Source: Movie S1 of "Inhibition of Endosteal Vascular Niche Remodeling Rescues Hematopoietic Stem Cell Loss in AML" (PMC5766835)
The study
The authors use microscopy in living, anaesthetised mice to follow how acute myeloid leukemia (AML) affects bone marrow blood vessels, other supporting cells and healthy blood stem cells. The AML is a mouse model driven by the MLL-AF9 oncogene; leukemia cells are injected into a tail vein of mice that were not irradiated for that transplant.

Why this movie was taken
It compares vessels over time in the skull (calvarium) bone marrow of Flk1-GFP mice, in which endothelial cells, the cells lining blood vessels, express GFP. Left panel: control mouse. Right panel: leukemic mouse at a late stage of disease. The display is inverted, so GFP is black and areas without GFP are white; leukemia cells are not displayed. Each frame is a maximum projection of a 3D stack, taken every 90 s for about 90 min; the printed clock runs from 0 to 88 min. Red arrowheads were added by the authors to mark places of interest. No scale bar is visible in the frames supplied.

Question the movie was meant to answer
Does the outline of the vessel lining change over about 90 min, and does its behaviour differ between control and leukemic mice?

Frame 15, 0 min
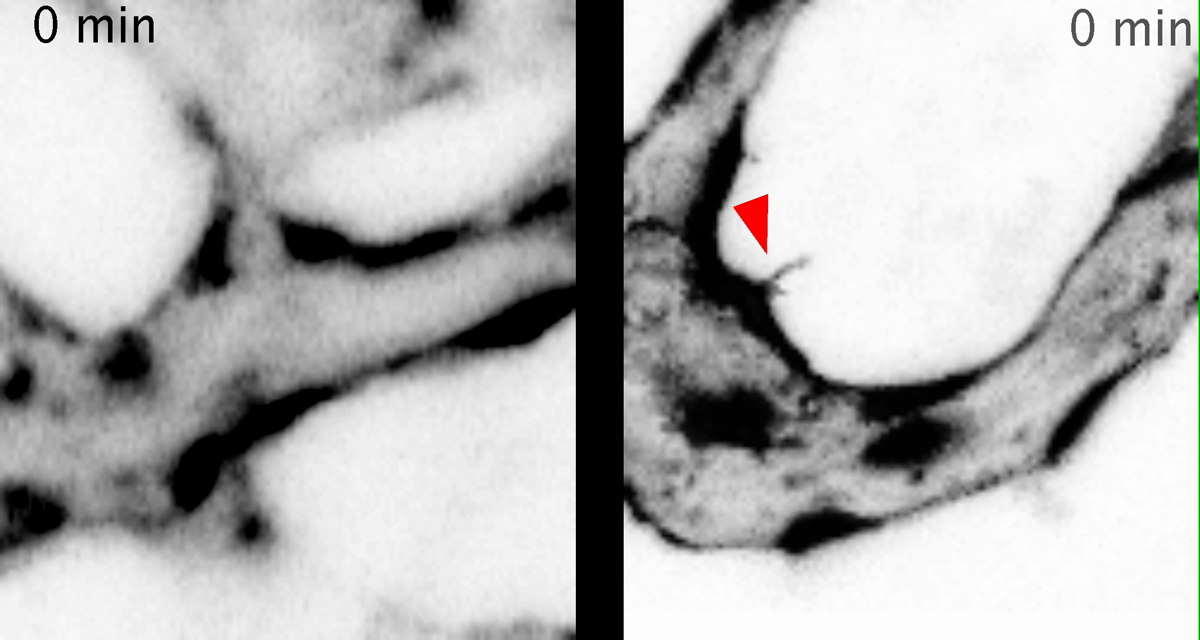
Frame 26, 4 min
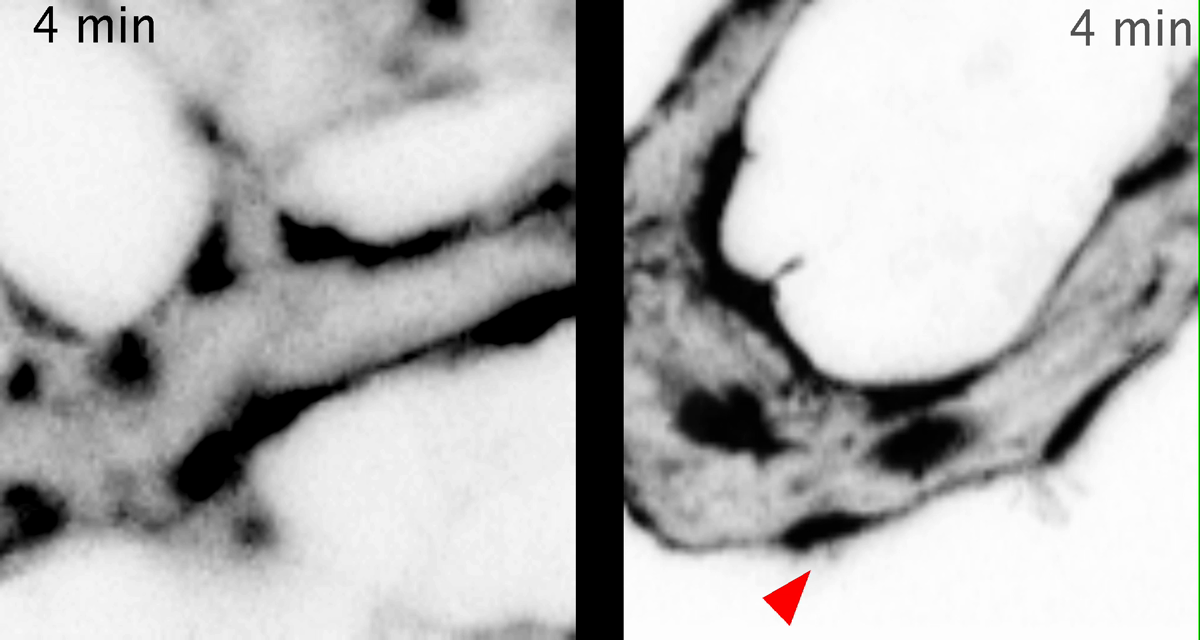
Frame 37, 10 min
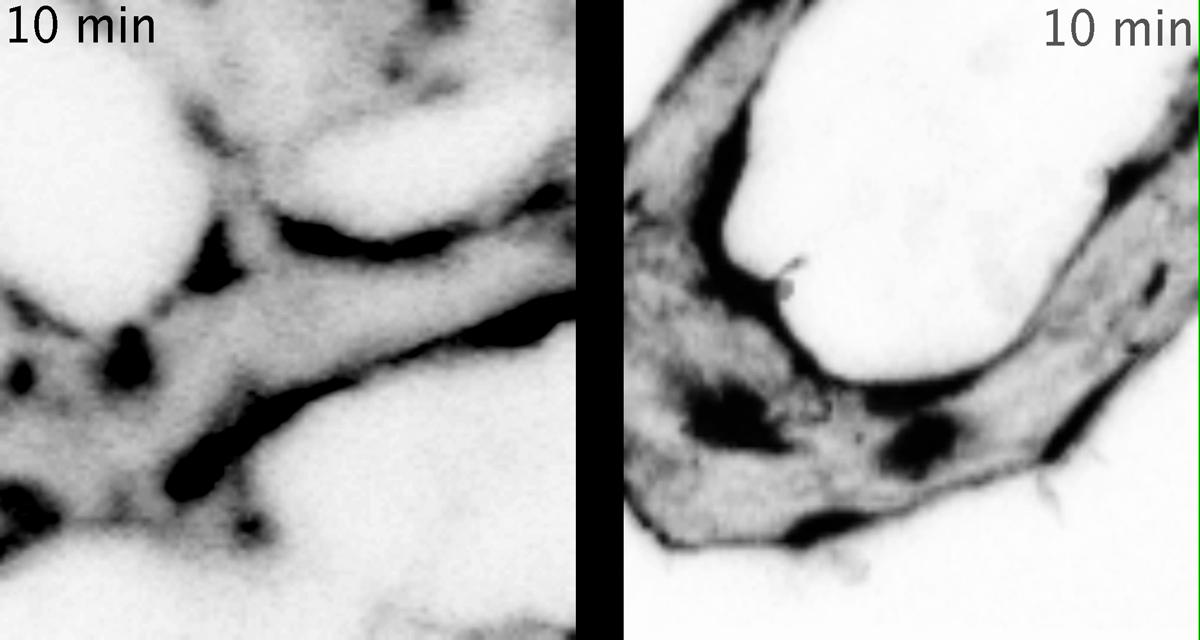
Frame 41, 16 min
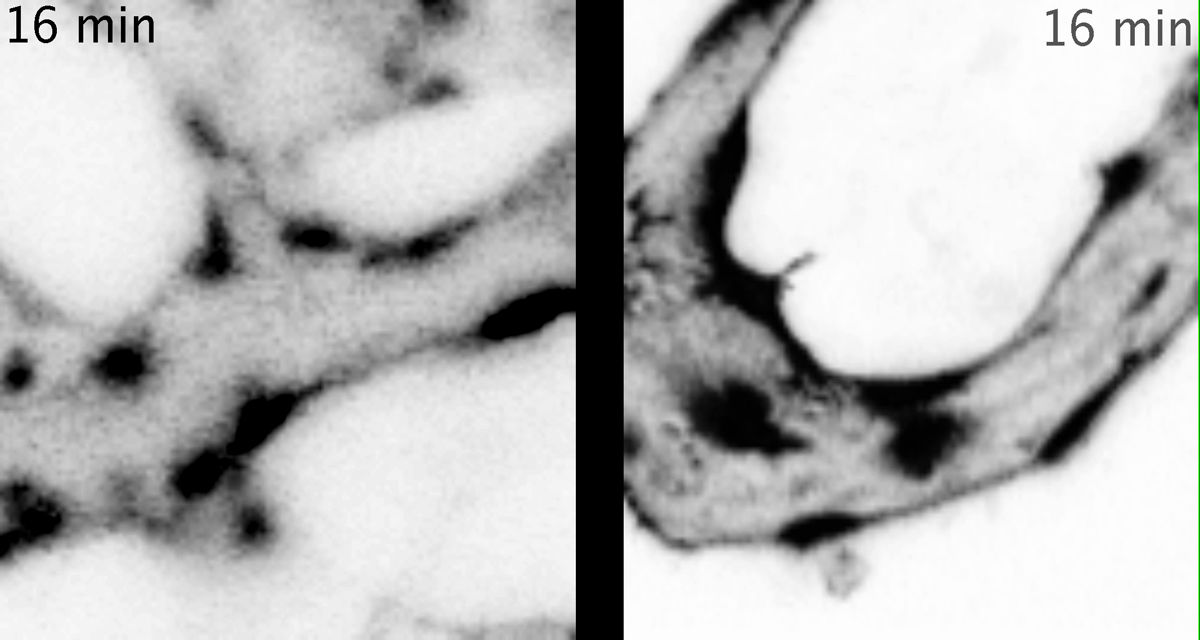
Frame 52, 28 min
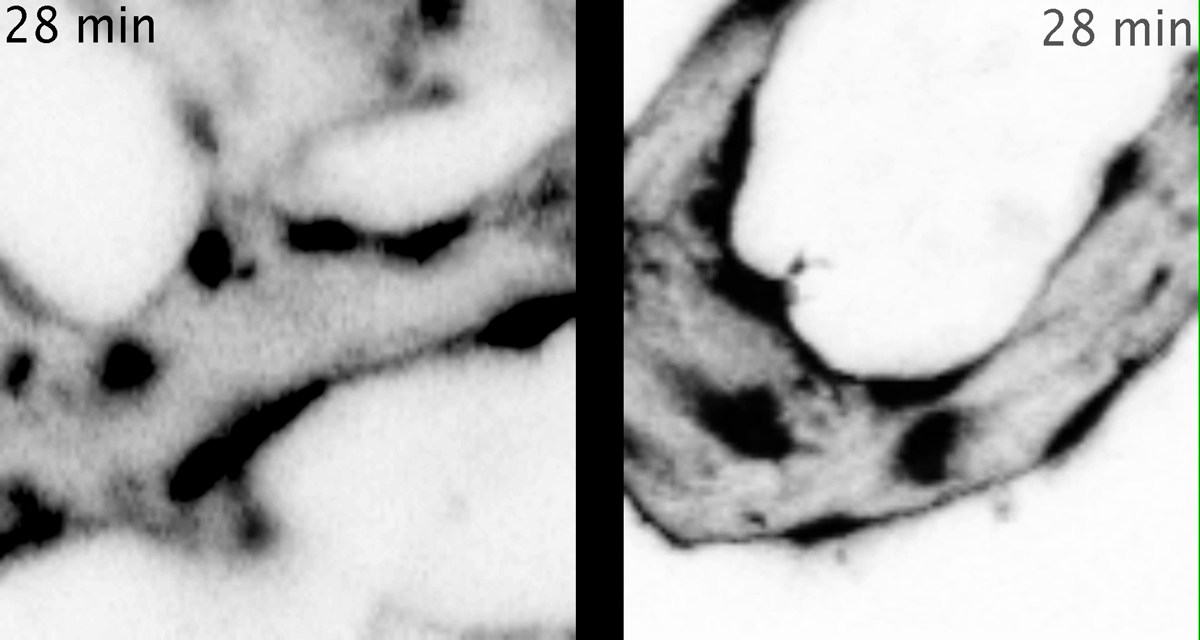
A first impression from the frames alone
One small stretch of lining repeatedly makes different kinds of protrusion. Seen: the same site bears a forked process at 0 min, a rounded lobe at about 6-13 min, a dense knob at 24 min, a long thread by 36 min, a second fine process at 51 min, and short spikes with a pale flap by 81-88 min. Much of the rest of this inner border stays smooth. Inference: activity seems fixed to a place and not to one type of actin structure. A persistent adhesion, local actin nucleators or a cue from an undisplayed neighbour could hold it there.

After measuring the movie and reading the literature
One vessel-wall spot keeps growing failed sprouts
In one leukemic mouse's skull marrow, a short stretch of vessel lining stays active for most of about 90 minutes, keeping a stub that pushes out and pulls back a thread next to a small lobe, while most of the rest of that border stays smooth.

Limits first. This is one site on one vessel in one leukemic mouse. The test the claim most needs, whether protrusions start at this place more than chance predicts, cannot be run here because the site shows only two bouts. Nothing about cause is displayed.

What is seen: in late leukemia the vessel pushes short extensions into the marrow and withdraws them. Over 60 time points at 90 s, the arrowhead site holds 70% of strong inner-border signal in 15% of the measured arc and is active in 55 of 60 frames. This holds at thresholds of 25-60 grey levels; at 12-15 the share falls to 19-28%, probably because of blur along the wall. Drift is about 10 px, and neighbouring border stays smooth while threads come and go.

The first reader's wording needs two corrections. Activity is near-continuous (0-70.5 and 78-88.5 min), not many starts. And the shapes do not follow one another at one point: there are two neighbouring roots. The upper is a rod that shortens to a knob at about 24 min, sends out a long thread (maximum 36 min, gone by about 57 min) and shrinks to a stub. The lower carries a lobe beside it, later its own fine process and spikes.

The site is not unique. Two outer-wall patches hold 47% and 45% of that wall's signal at threshold 22 and also mix lobe, knob, hook and thread. Outer bouts lie closer together than random (p = 0.013, 13 bouts), but the window was post hoc and bouts are not independent. Against fixed places, one patch shifts 40-50 px and 5 of 13 bouts, all small, fall elsewhere. The control field gave weak hits only (maximum 48 against 157), and a blurred AML panel was still detected; faint control threads could be missed. Other movies offer no comparable wall.

Best reading, inferred: endothelial cells in an abortive tip-like state, using ordinary filopodia and lamellae. Two overlapping cells or a hidden anchor are not excluded. The authors describe sprouts that form and retract, raised VEGF-A and possible tip-cell competition; Figure 2G arrows this site at 0, 15 and 33 min, while Figure S1 holds no time-lapse. Zebrafish tip cells lacking directionality behave similarly. What is left as new is small: dwell and patchiness of failed sprouting at three patches in one vessel.

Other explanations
1. A fixed cue or anchor (leukemia cell, macrophage, matrix, adhesion). For: long dwell; the knob persists as a base. Against: nothing displayed shows one; roots slide and point different ways. About 15% as main cause; untested.

2. Two or more processes from different cells or depths overlapping in the projection. For: two roots of differing darkness. Against: side by side at the end of one dark cell body, with quiet border around. Explains mixed shapes, not patchiness. About 30% that two cells are involved, compatible with the favoured reading; untested without cell borders.

3. A GFP-bright perivascular or myeloid cell, or debris, attached to the wall. For: the dense knob sometimes joins the wall only by a thin neck. Against: it derives continuously from the rod. About 10%.

4. Focus, drift or registration. Against: neighbouring border is smooth in the same frames while threads of tens of px grow and retract over successive frames. About 2%.

5. Chance placement of long-lived protrusions. Cannot be excluded for the inner site (2 bouts); weakly disfavoured on the outer wall (p = 0.013, post hoc).

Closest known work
Nearest: PMC5766835 (source, opened): same site arrowed at three times; persistence of place and mixed shapes not discussed.
PMC12702683 (opened): zebrafish brain tip cells in a non-directional phase repeatedly extend and retract about two protrusions in various directions; cxcr4a mutants stay in it. Same: repeated probing with lost directionality. Differs: embryo, established sprout tip, no leukemia.
PMC7934951 (opened): VEGF-driven filopodia on cells fixed in a vessel, with feedback before tip selection; names lamella-type extensions too. Differs: simulation and zebrafish.
PMC6045577 (opened): mouse cornea tip filopodia extend, branch and regress.
PMC4528263 (opened): clustered filopodial bursts; filopodia can extend from lamellipodia.
PMC4167701 (opened): lamellipodial cycles beside filopodia adhesions, fibroblasts.
PMC11496675 (opened): endothelial vesicle formation in marrow including AML; passages read do not describe this.

Left as new: only that, within one leukemic vessel, failed sprouting dwells at a few short patches, lobe and thread side by side.

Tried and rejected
- Sequence of different forms from one point: rejected; two coexisting roots.
- Many repeated starts at the site: rejected; two bouts.
- Dark-pixel protrusion mask: followed the halo. Tophat kymograph: picked up gaps inside the vessel.
- Low thresholds: site share drops to 19-28%, against the claim unless the halo is excluded.
- 8-34 deg patch: a cell body, not a protrusion.
- Lower "reach" trace after 76 min: noisy single-frame jumps.
- Control. Tophat gave 439 px against AML 1541, with blurrier, noisier control. Same profile on three control islands: 19, 77 and 63 background-subtracted pixel-frames (11, 34 and 19 frames with any hit), maxima 36-48, against AML 310 (59 frames), maximum 157. Control is therefore not zero. When the AML panel was blurred (sigma 3 and 5, noise added) its site was still found in 44 and 28 of 60 frames with field maxima 124 and 98. So strong protrusions would probably have been seen in the control; faint ones could be missed. One control field only.
- Random placement of outer bouts: p = 0.013, post hoc. Not run for the inner site: 2 bouts.

